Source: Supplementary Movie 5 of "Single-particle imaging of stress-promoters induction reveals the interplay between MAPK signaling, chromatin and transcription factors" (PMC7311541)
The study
The authors image live Saccharomyces cerevisiae under high-salt (hyper-osmotic) stress, following the stress kinase Hog1 and transcription from salt-responsive promoters in single cells.

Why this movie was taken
It is the "pulse" condition of a flow-channel series (step, pulse, ramp). Medium is switched to 0.2 M NaCl at time zero and back to 0 M NaCl 7 min later. Cells carry the STL1 promoter driving RNA with PP7 stem-loops. Four panels, left to right: green, maximum projection of a Z-stack, PP7-GFP, which binds the stem-loops so that an active transcription site would appear as a bright nuclear focus; fluorescein in the medium makes the green background brighter when NaCl is lower; red, Hog1-mCherry, for its location; far-red, Hta2-tdiRFP, marking nuclei (panel inferred from the strain); merge, apparently green and red. The printed number is time, taken to be minutes, +00 to +34. No scale bar is given.

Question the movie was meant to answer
Do Hog1 location and PP7-GFP foci change during and after a short salt pulse, when, and in which cells?

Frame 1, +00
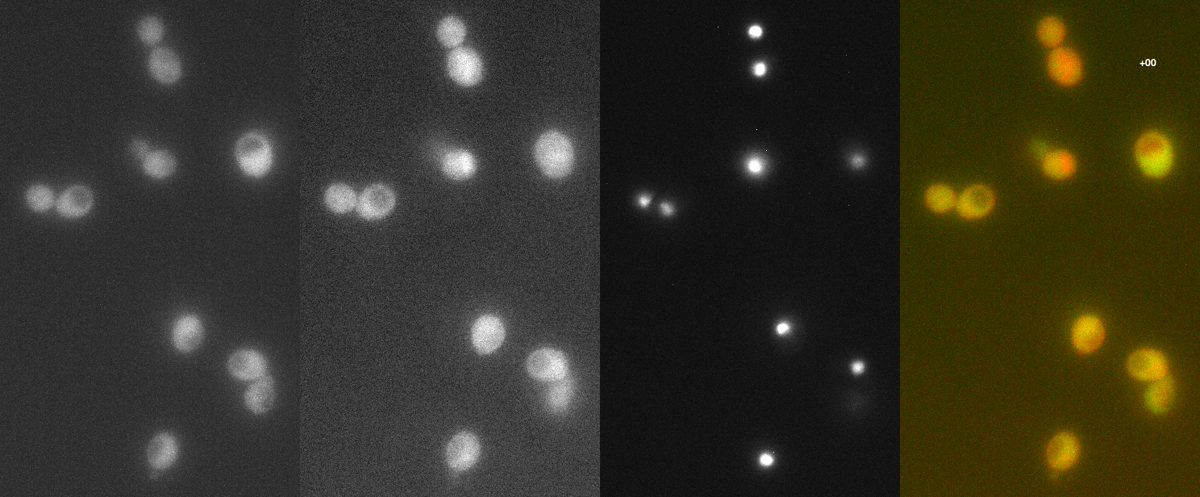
These budding yeast cells sense external osmolarity through the HOG pathway. From other work, high salt draws water out of the cell, and membrane sensors activate a kinase cascade ending in Hog1. Phosphorylated Hog1 accumulates in the nucleus, where it helps switch on genes such as STL1, a glycerol importer, while the cell builds up glycerol to regain water and turgor. Hog1 then normally leaves the nucleus. Here the STL1 promoter drives RNA whose stem-loops bind PP7-GFP, so nascent transcripts would gather it into a nuclear focus. A 7 min salt pulse asks whether transcription starts, and whether it outlasts the stimulus.

At time zero the cells look unstimulated. Hog1-mCherry spreads through the cytoplasm, with no clear peak at the nuclei marked by Hta2; one budded cell is brighter on one side, but that region does not clearly match its nucleus. PP7-GFP is also diffuse and no cell shows a distinct focus, so no STL1 transcription is detectable. Cells differ in PP7-GFP level, probably through expression. Large round areas lacking PP7-GFP in several cells are probably vacuoles. Several cells form touching pairs, probably mothers with buds or recently divided daughters. Salt has probably not yet acted on them.

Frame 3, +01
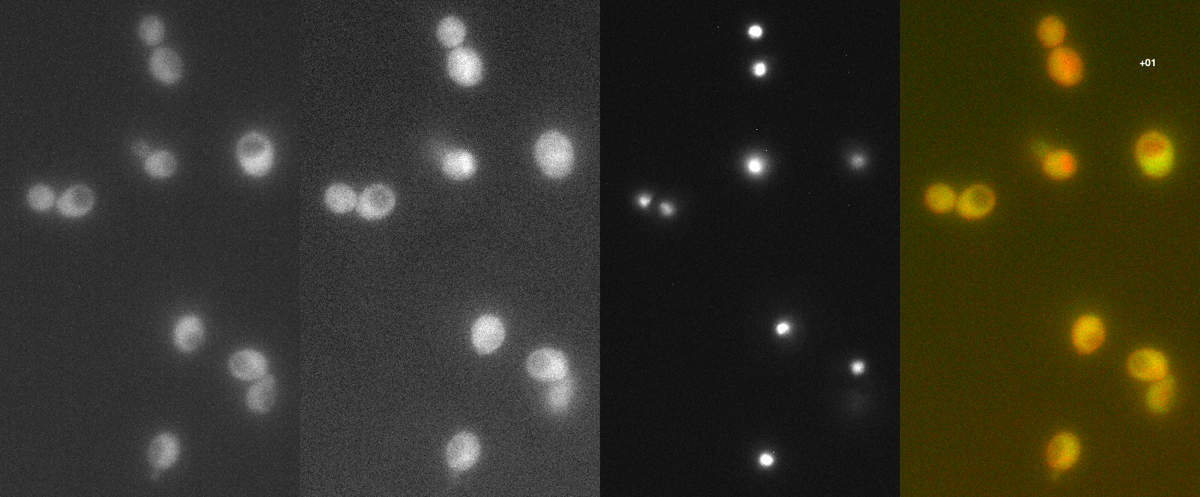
The cells show no detectable osmotic response yet. PP7-GFP remains diffuse and no nuclear focus appears, so STL1 transcription is still undetectable. Hog1-mCherry also shows no new peak at the Hta2-marked nuclei, though its panel looks so unchanged, even where cells shift slightly in the PP7-GFP panel, that it may be a held image rather than a fresh measurement. Cell outlines and the probable vacuoles keep their size, so there is no visible sign of water loss.

The fluorescein background has not clearly dimmed either, which suggests that the salt has probably not fully reached these cells, or has only just begun to. In other work, Hog1 enters nuclei within a minute or two of salt exposure and STL1 transcription follows some minutes later, so silent promoters at this point would be expected even if signalling had already started.

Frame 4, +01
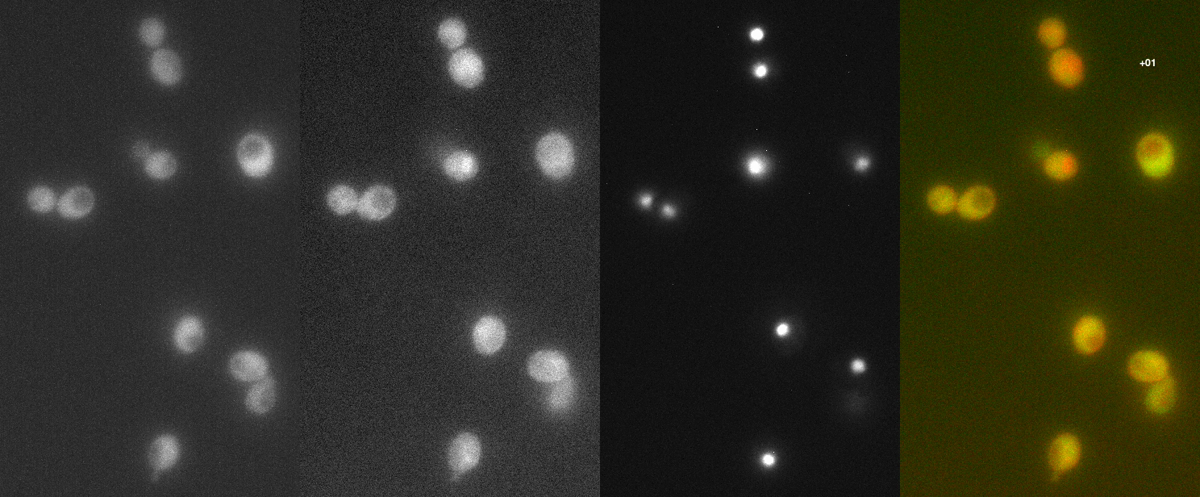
The cells still show no Hog1 response, and this time the evidence is firmer. The Hog1-mCherry image has clearly been renewed, which supports the earlier suspicion that the previous one was held over. The kinase remains spread through the cytoplasm, with no new peak at the Hta2-marked nuclei. The budded cell keeps its Hog1-rich side, still offset from its nucleus, so this looks like a standing feature of that cell rather than import triggered by salt.

PP7-GFP forms no nuclear focus, so STL1 transcription remains undetectable. Cell outlines are at most marginally smaller, too little to claim water loss. The fluorescein background is not clearly dimmer; the Hog1 panel's background has darkened, but that does not report salt. Probably the salt has only begun to arrive, or the kinase cascade has not yet moved enough Hog1 into nuclei to show.

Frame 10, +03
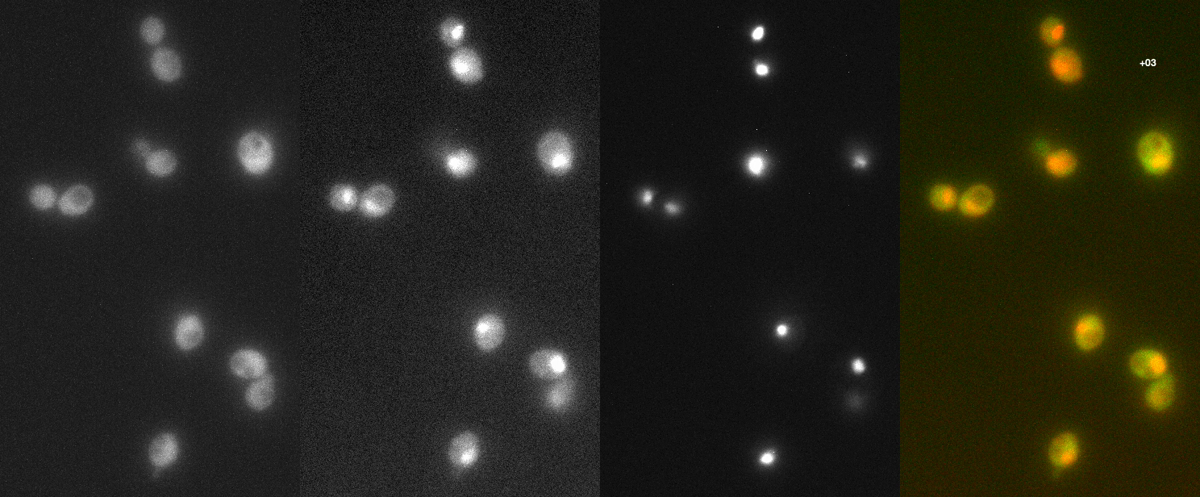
The salt has now reached the cells, drawn water out of them and switched on the HOG pathway. The fluorescein background drops late in +01, and at that moment all ten cells shrink by about 12% in outline area and stay small through +03. By clock +02, the next renewed Hog1 image, Hog1-mCherry peaks at the Hta2-marked nuclei in every cell, even the out-of-focus lower cell of the lower pair, where the peak is weak. The budded cell's Hog1 maximum has moved onto its nucleus, unlike its earlier offset patch. In other work cell volume likewise falls at once and nuclear Hog1 peaks within 3 to 5 min of mild salt (PMC3835318). This near-synchrony suggests a shared stimulus and a fast cascade, with phosphorylated Hog1 probably imported and retained in the nucleus.

In the largest cell the probable vacuole collapses to less than half its area as the cell shrinks, so it is probably giving up water too. PP7-GFP still forms no convincing nuclear focus. Nuclear Hog1 therefore precedes detectable STL1 transcription, probably because promoter opening and polymerase recruitment take additional time.

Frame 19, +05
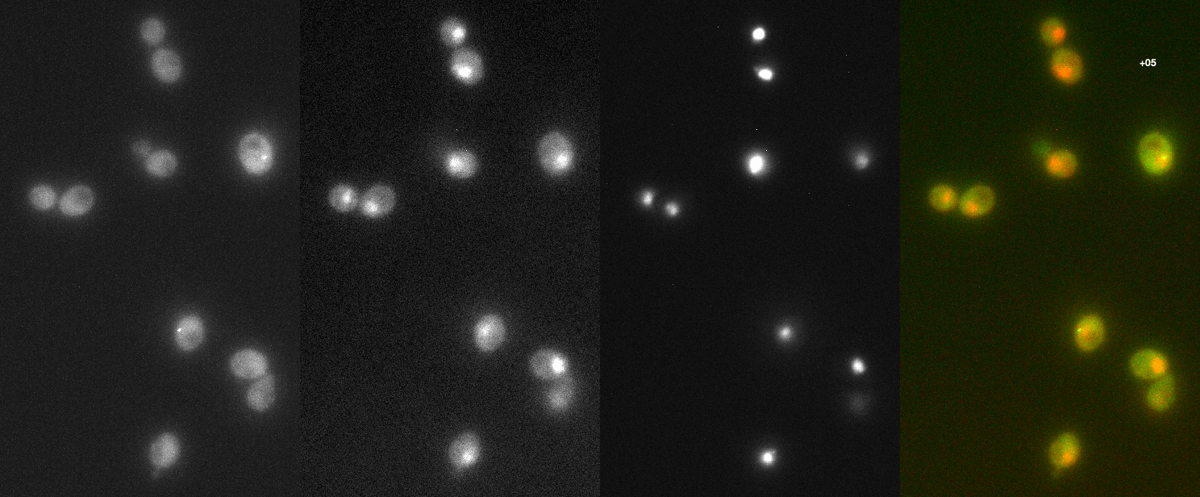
STL1 transcription has now started, but only in some cells. In the isolated cell in the lower half, PP7-GFP gathers into a small focus around clock +04. A second focus appears in the largest cell at about +05. Both persist to the current frame and lie at or near the edge of the Hta2-marked nucleus, as expected for nascent RNAs held at a transcribing locus. Detectable transcription therefore trails Hog1 nuclear entry by about 2 to 3 min.

Salt is still present, since the fluorescein background stays low, and the cells stay shrunken, with at most a percent or two of recovery. Hog1-mCherry accordingly stays nuclear, and on average its nuclear excess over cytoplasm still rises, from about 1.7-fold at +02 to 1.9-fold now, so these cells have not yet adapted. The largest cell keeps a strong peak; the isolated cell's is somewhat lower, but its nucleus has also blurred. Two of the strongest Hog1 peaks, in the upper cell of the top pair and the upper cell of the lower pair, come with no focus. Nuclear Hog1 thus seems insufficient to fix when a promoter fires; chance steps in chromatin opening probably add delay.

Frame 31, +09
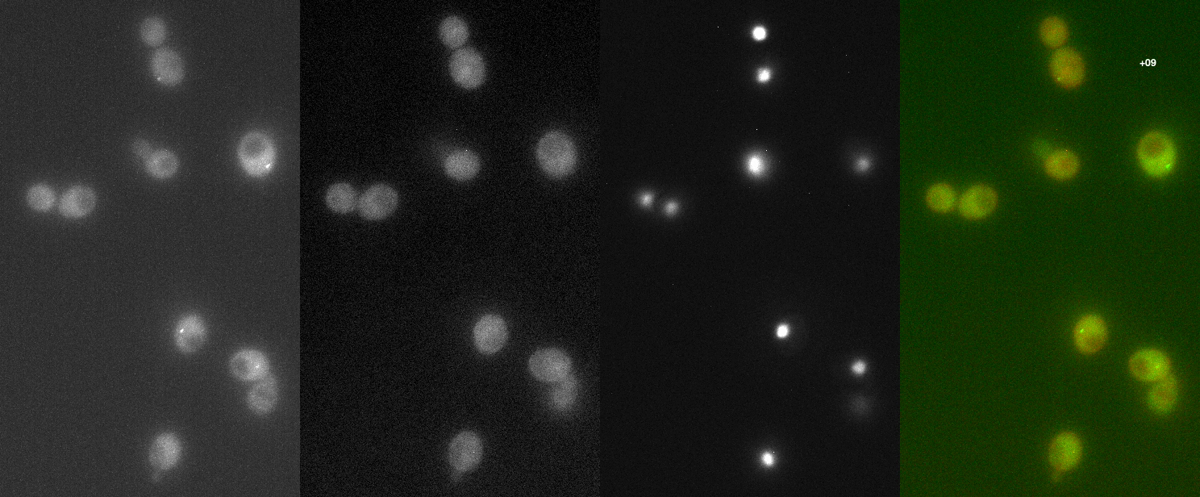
The salt pulse has ended, the cells have refilled with water and HOG signalling is shutting off, while transcription already under way outlasts it. More STL1 promoters fire first: around +06, PP7-GFP foci appear in the lower cell of the top pair and the smaller cell of the left pair, then in the budded cell just as the medium begins to change. The fluorescein background climbs from late +06 to its salt-free level at +07, and the cells swell back from about 88% to 99% of their starting area within about half a minute. The largest cell's probable vacuole reopens in the same step. Hog1-mCherry is still nuclear then and leaves over the next minute, reaching its resting distribution by +08. Nuclei do not blur together, so focus loss does not explain this. Restored turgor probably stops the cascade, letting phosphatases inactivate Hog1 for export.

The strongly Hog1-nuclear upper cell of the lower pair gains its focus only at about +07, after the salt has gone but while Hog1 is still nuclear, so it was delayed rather than unresponsive. By +09 foci remain in this cell, the largest and the isolated cell, and more weakly in the lower cell of the top pair; those in the budded and smaller left cells have faded at about +08. Polymerases already on the gene are probably finishing.

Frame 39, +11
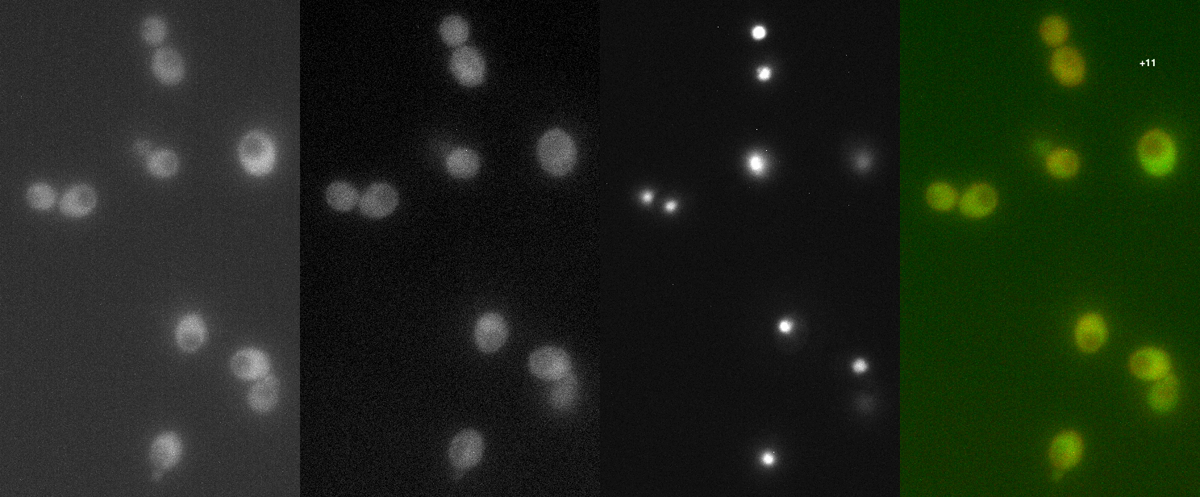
The STL1 promoters have now shut down in every cell, about 3 to 4 min after salt removal and roughly 2 min after Hog1 left the nuclei. The lower cell of the top pair loses its PP7-GFP focus early in +09 and the isolated cell, the first to fire, late in +09. The budded cell shows one spot for a single time point in +09 and then goes dark. The largest cell and the late responder in the lower pair keep theirs until about +10.

Hog1-mCherry keeps its resting distribution, so the kinase has not returned. Without nuclear Hog1, new initiation probably stops, and the last polymerases finish and release their RNAs, which are too dim singly to see. The step experiment of the same study supports this: with salt left on, Hog1 is still nuclear and several foci still shine at +11. Hta2 blurs in the largest cell, but most other nuclei stay sharp, so defocus cannot explain the general loss. The fluorescein background stays at its salt-free level, and the cells, back at their starting size, swell no further.

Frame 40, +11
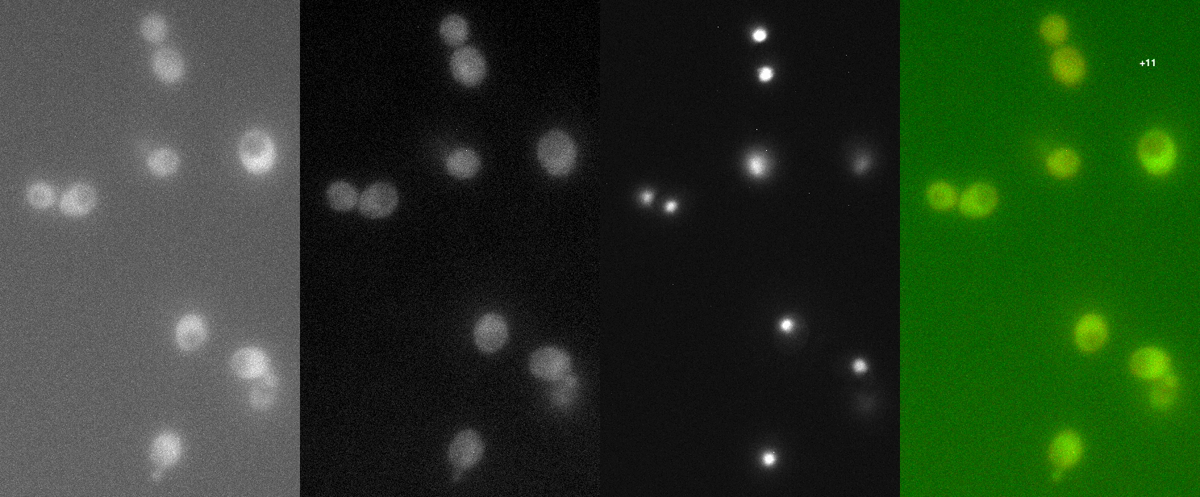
The cells remain in the post-stress state: Hog1-mCherry keeps its resting distribution, with no peak at the Hta2-marked nuclei, and PP7-GFP forms no nuclear focus, so STL1 stays off. Most nuclei remain sharp, so a missed Hog1 return is unlikely in those cells.

The medium is what changes. The fluorescein background nearly doubles in one step, and every cell brightens by about the same amount as the medium around it. The cells' own PP7-GFP signal above background is therefore almost unchanged, as expected if extra dye lies above and below them. The background had already returned to its starting, salt-free level after washout, so clearance of leftover salt cannot explain the rise; a bubble of dye-rich medium or uneven flow is more likely. The cells neither restart HOG signalling nor visibly swell, so the osmotic change is probably small.

In the lower pair, a small lobe becomes visible where the two cells touch. It could be a bud revealed by a tilt or focus shift, since growth this fast is unlikely.

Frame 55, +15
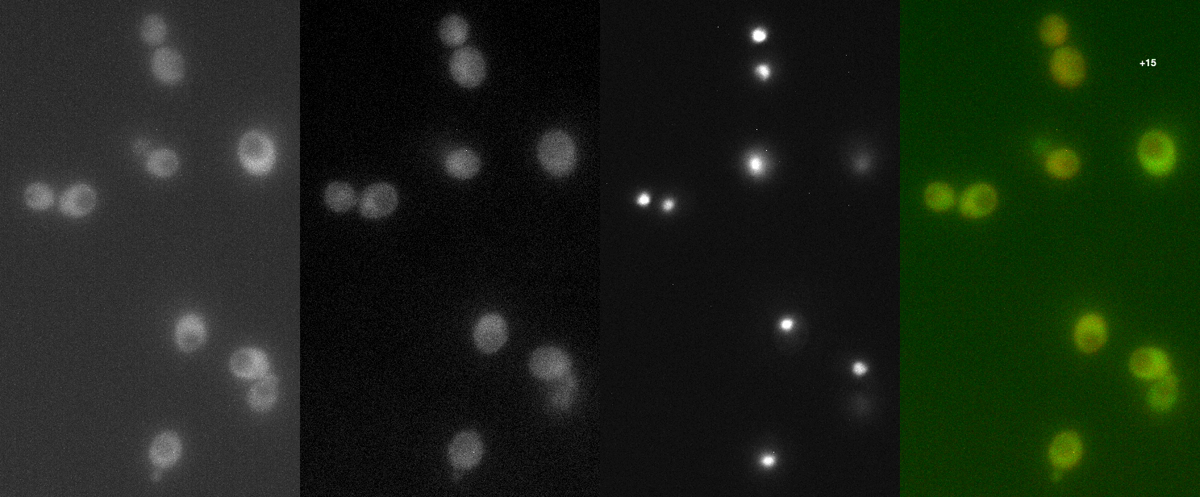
The cells stay recovered and do not re-engage the HOG pathway. The fluorescein background falls back within one time point of the +11 flash to the level it had held since washout, and stays there, well above its level under salt. The flash was therefore a dye or flow fluctuation lasting less than about half a minute, and the medium has remained essentially salt-free. Hog1-mCherry accordingly keeps its resting distribution for the next 3 min, although it entered nuclei within about 2 min of the original pulse.

PP7-GFP forms no focus in any cell, even beside sharp Hta2-marked nuclei, so STL1 stays off. The promoters probably need continuing Hog1 input, and past firing leaves no visible activity.

Probable vacuoles look round and clear in the isolated and lowest cells, which fits settled water balance. The small bud of the lowest cell, which did not lengthen under salt, now begins to reach further from its mother, so growth is probably resuming. The lobe in the lower pair is no longer distinct, so it depends on focus and its identity is open.

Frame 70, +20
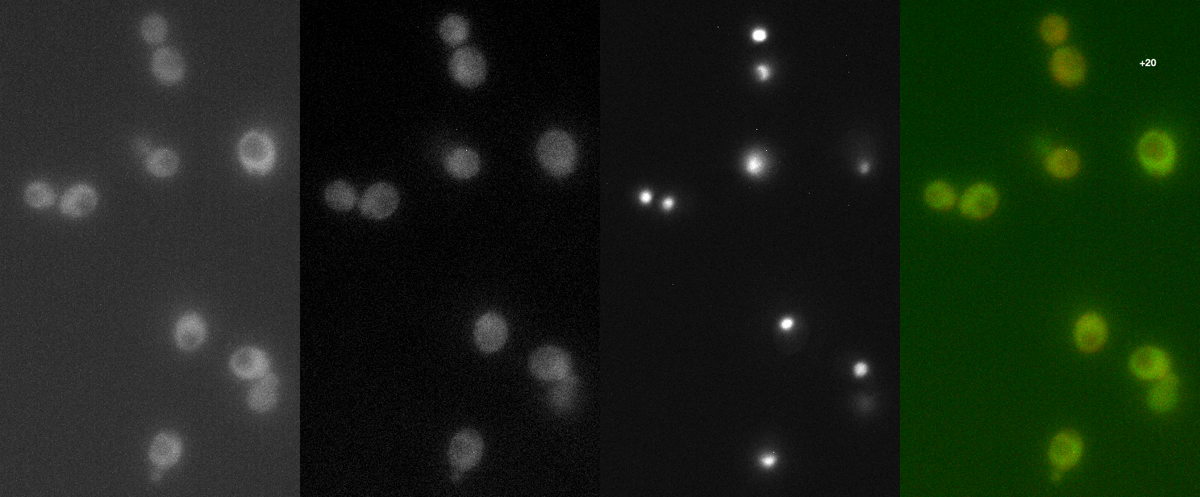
The cells hold their recovered state, and neither Hog1 nor STL1 shows a second wave. Hog1-mCherry stays evenly spread, without peaks at the Hta2-marked nuclei, though it dims steadily, probably by bleaching, so very weak peaks would be harder to see. No lasting PP7-GFP focus appears. The fluorescein background stays nearly constant at its salt-free level, so the cells receive no new osmotic cue and the flash at +11 had no delayed effect. Eight or more minutes of silence also suggest that the promoters keep no lasting active state without Hog1, although whether they would fire faster on a second pulse cannot be judged here.

In the largest cell, Hta2 gains a small sharp spot from about +17, and in the lower cell of the top pair the nucleus becomes notched. Both probably reflect nuclear movement or turning, perhaps against a vacuole or with the Hta2-poor nucleolus coming into view, rather than division. The lowest cell's bud continues to lengthen and brighten slightly, and cell outlines are a few percent larger than before the salt, so slow growth has probably resumed.

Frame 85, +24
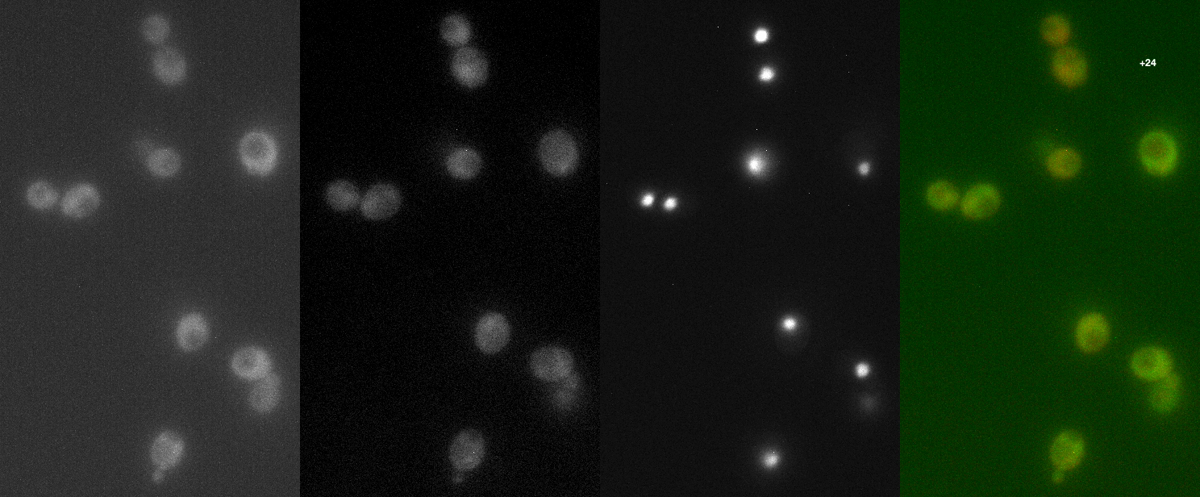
The cells remain in their resting state, now about 17 min after salt removal. Hog1-mCherry forms no lasting peak at the Hta2-marked nuclei and PP7-GFP forms no focus, so neither the kinase nor STL1 rebounds. The Hog1 signal covers both cytoplasm and nuclei without a clear gap. This fits other work in which resting Hog1 shuttles through both compartments, and stress shifts the balance toward nuclear retention. A brief rise of about a tenth in fluorescein at +22 brings no response.

The notched nucleus in the lower cell of the top pair becomes compact and round by about +22, and no second Hta2 mass appears. This reversal supports my earlier reading of movement or turning rather than division. The largest cell's nucleus looks more compact by +24, probably because it has moved further into focus. The lowest cell's small bud extends a little further and looks rounder and clearer in both the PP7-GFP and Hog1 panels. It has probably grown since washout, although a small tilt could add to the effect because its mother's nucleus is slowly losing focus.

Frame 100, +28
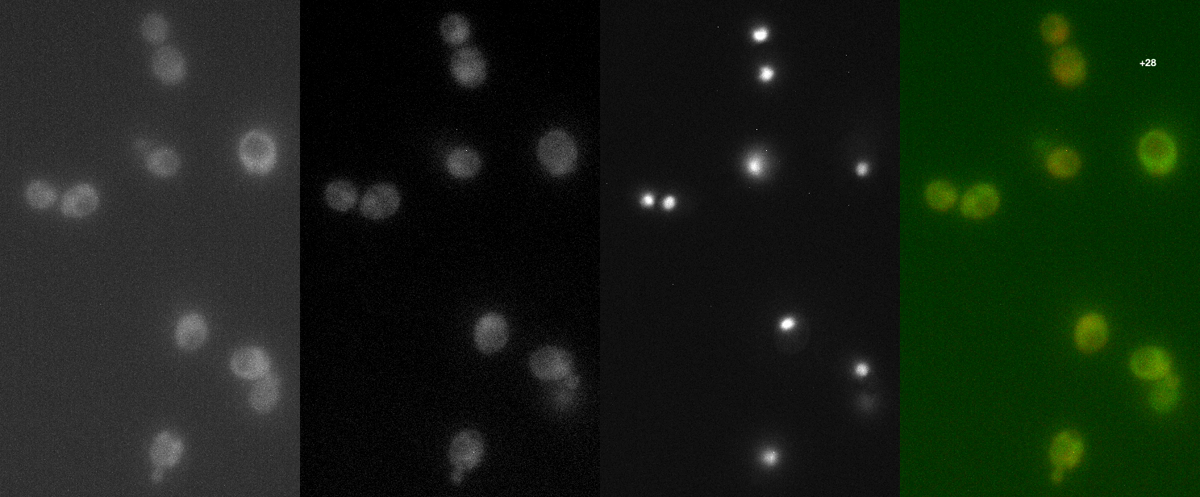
The cells stay in their resting state about 21 min after salt removal, with no late wave of signalling or transcription. Hog1-mCherry remains spread across cytoplasm and nuclei without new lasting peaks at Hta2, and PP7-GFP forms no lasting focus, even in the late responder of the lower pair, whose nucleus stays sharp. Apart from a short, small rise at +25, the fluorescein background is steady, so the cells probably receive no new osmotic cue.

The isolated cell's nucleus becomes sharper and slightly oval from about +25 and stays so. Hta2 remains a single mass, so the nucleus has probably turned or moved into focus rather than begun dividing, especially as this cell shows no bud.

In the lower pair, a small Hog1-containing lobe is again visible where the cells touch. Its return at the same place suggests a real structure, perhaps a small bud or the tip of one of the cells, that drifts in and out of focus. The lowest cell's bud stops lengthening over these minutes.

